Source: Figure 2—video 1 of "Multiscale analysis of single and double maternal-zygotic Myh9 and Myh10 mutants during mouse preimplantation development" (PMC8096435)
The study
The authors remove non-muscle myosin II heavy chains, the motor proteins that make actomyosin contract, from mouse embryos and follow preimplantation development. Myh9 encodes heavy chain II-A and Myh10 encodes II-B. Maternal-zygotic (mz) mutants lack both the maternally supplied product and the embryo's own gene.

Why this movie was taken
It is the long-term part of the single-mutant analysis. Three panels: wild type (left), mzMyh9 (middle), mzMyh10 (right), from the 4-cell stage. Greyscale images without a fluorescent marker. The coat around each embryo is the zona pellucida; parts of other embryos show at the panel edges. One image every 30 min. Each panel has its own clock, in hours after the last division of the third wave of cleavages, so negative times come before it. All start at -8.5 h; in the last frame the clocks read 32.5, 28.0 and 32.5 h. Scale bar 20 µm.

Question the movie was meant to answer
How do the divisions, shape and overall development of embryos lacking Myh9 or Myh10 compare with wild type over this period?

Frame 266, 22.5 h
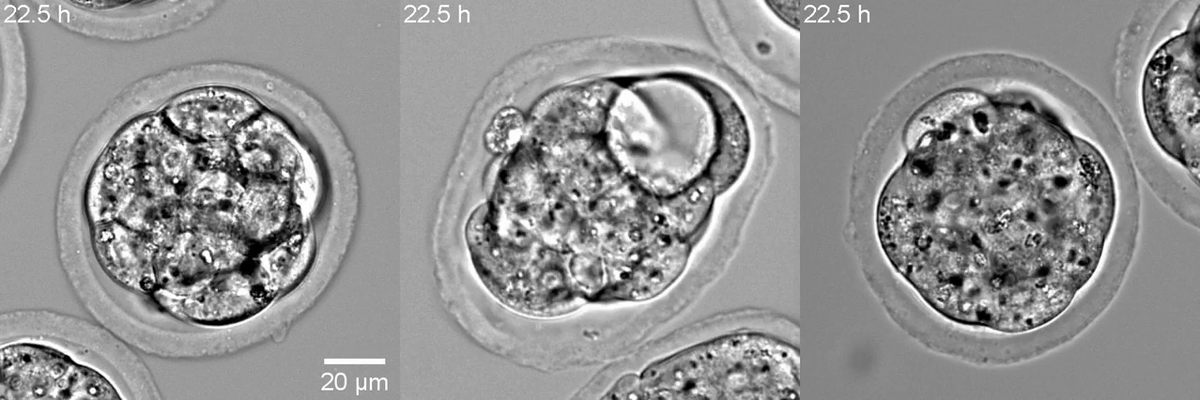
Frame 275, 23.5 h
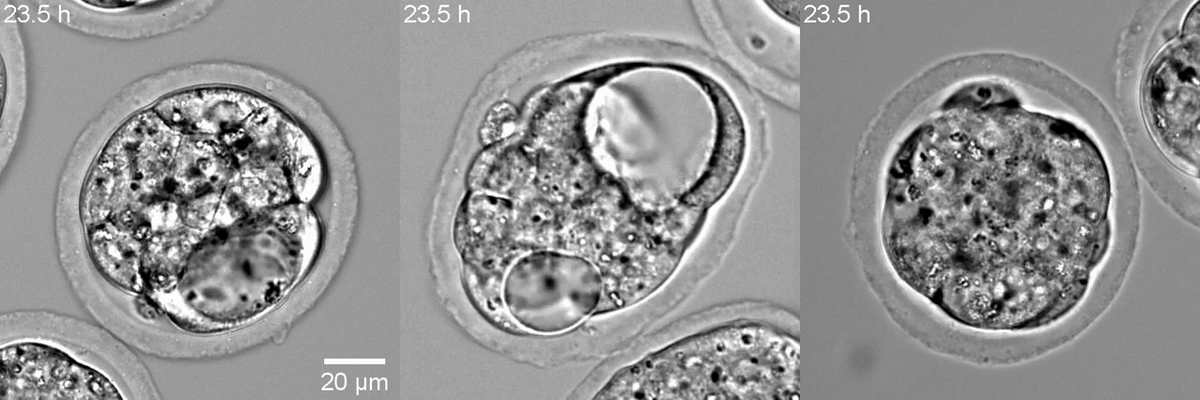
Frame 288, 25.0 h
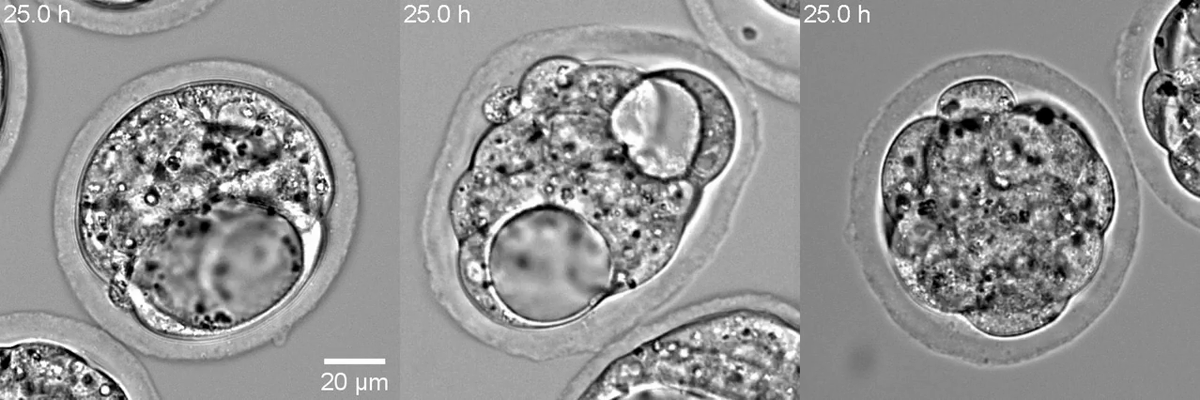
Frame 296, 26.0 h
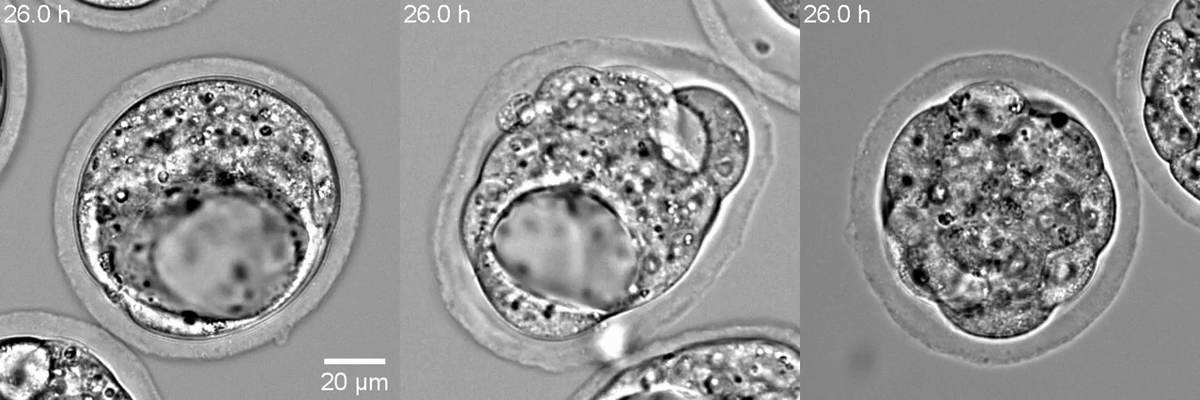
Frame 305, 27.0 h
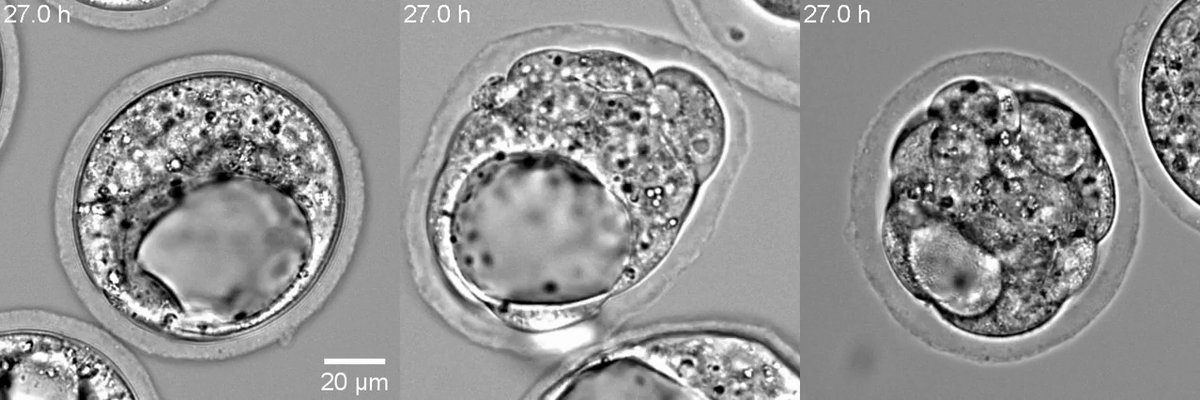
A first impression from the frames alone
The larger of two fluid spaces starts losing while the smaller one grows, opposite to simple size-based lumen coarsening. Seen: at 24.0 h the first cavity is about 48 µm wide and the second about 32 µm. By 25.0 h the first is about 29 µm and the second about 40 µm. The first refills a little by 25.5 h, yet the second keeps widening, and the first is gone by 27.0 h. Established: with equal wall tension the larger lumen has lower pressure and should gain fluid; contact tension and adhesion differences can change the winner. Inference: treating both as spheres, the first lost far more volume between 24.0 and 25.0 h than the second gained, so leakage or uneven wall tension, not size alone, probably decided the loser. My earlier explanation of flow toward the larger lumen fits only after about 25 h.

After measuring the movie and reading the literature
Bigger embryo cavity deflates while smaller one wins
In one mouse embryo lacking the motor protein Myh9, the larger of two fluid cavities deflated while the smaller kept growing and became the final cavity; the embryo's outline shrank at the same time, which is consistent with fluid leaking out but does not prove it.

The tests that would settle the cause cannot be run here: 3D volumes, a dye in the medium, a junction marker and more mzMyh9 embryos. The observation stands for one embryo; the cause is open.

A mouse blastocyst normally ends with one fluid cavity. When connected cavities compete under equal wall tension, the larger should win. In this mzMyh9 embryo the opposite happens at first. The cavity beside the large outer cell measured 49 µm at 24.0 h, when the opposite cavity measured 33 µm. An hour later they were 31 and 40 µm. The first refilled slightly at 25.5 h and was gone at 27.0 h, while the second reached 56 µm. The reversal survives a ±1.3 µm tracing error and different shape models, and the images are distinct.

Where did the fluid go? Between 24.0 and 25.0 h the first cavity lost about 46 pL and the second gained about 13. The embryo's outline shrank by 7% by hand and 8% by an edge finder. Hand-traced embryo volume and total cavity fluid changed in the same direction in 5 of 5 hours. The second cavity's growth did not jump. These favour leakage out of the embryo over transfer between cavities. Against it, the edge finder also reports a 7% drop in wild type at 19-20 h, when no cavity is present, and the tracing was single-plane and not blind. I put leakage at about 50%. An earlier space at the same end also disappeared, at 20.0-20.5 h, but the area change then is within the non-fluid range.

The first reader's measurements hold. Of the two suggested causes, leakage is modestly favoured and uneven tension is untested. After 25 h the second cavity was larger and its gain nearly matched the first one's remaining loss, so ordinary coarsening may have finished the job. Whether the second space began as a vacuole is unresolved.

The reversal is seen in 1 of 3 embryos with competing cavities. In the double mutant they were tied before one took over; in a half-cell-number embryo the larger won. A link to Myh9 loss cannot be claimed.

Fig 2A marks the nascent lumen at one end and the final cavity at the other. I found no comment on the switch in the passages and figures opened; Fig 2-figure supplement 1 and Figs 3-8 were not opened. The nearest opened paper, PMC8445475, already allows a smaller lumen to win in theory, and collapse is known in human blastocysts (abstracts). What remains new is one described case of a known kind.

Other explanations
1. Reversed coarsening through cell contacts, from unequal tension or pumping: about 30% for 24-25 h. For: theory lets the smaller lumen win when it pumps more, and mechanical gradients are said to matter. Against: pure transfer conserves fluid, but the traced total fell from 81 to 48 pL and the second cavity did not speed up. Tension and pumping were not measured.
2. Ordinary coarsening after 25 h: about 50%, for the late phase only. For: the second cavity is larger from 25.0 h and late loss and gain nearly match. It cannot explain the start.
3. Focus or rotation as the main cause: about 15%. For: single plane, bright out-of-focus rim, embryo shifts after 26 h. Against: the neighbouring cell and fragment look in focus at 24-25 h, and cells meet where the cavity was at 27.0 h.
4. Squeeze by a dividing or moving cell: about 5%. No division seen beside the cavity in this plane.
Separate question, the nature of the second space at 22.5-23.5 h: vacuole inside a cell about 25%, lumen between cells about 75%. It is round and close to the surface, but starts near a cleft and becomes a lined blastocoel by 27 h. Undecided; if a vacuole, simple coarsening theory does not apply at the start.

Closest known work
Nearest opened: PMC8445475 (passages), hydro-osmotic coarsening theory. Same: two lumens compete, the smaller can win ('reversed coarsening') or both can collapse. Differs: theory for micron-scale lumens. Left as new: one observed case, in one mutant embryo, of a roughly 49 µm cavity losing to a 33 µm one with the embryo shrinking.
PMC8096435 (source, opened in passages): same embryo, event not described in them.
PMC6993169 and PMC10546075 (abstracts only): spontaneous collapse of human blastocysts.
PMC2954319 (abstract only): Cdx2 loss gives defects in keeping the cavity.
Dumortier 2019 and Chan 2019, probably the closest experiments, were seen only as cited and not read, so novelty is not fully tested.

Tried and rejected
Duplicate or spliced frames: rejected. Focus as sole cause at 24-25 h: judged unlikely by eye, not excluded. A texture outline agreed in sign (8537 → 7839 µm²) but ran into the neighbour after 26 h. The edge finder also dropped in wild type (-7.1%, 19-20 h) and mzMyh10 (-3.4%, 22-23 h) without a cavity; I therefore withdrew the 20.0-20.5 h area fall as support and lowered leakage from 65% to 50%. Repeat of the reversal in the double mutant: a tie; in the half-cell-number embryo: larger won. In mzMyh10 the first cavity shrinks and regrows at 28-30 h with area 5295 → 5117 µm² (-3.4%, 28.0-29.5 h), too small to use either way. Fig 2-video 3 covers only the third cleavage; Fig 8 videos show vacuoles in single cells.

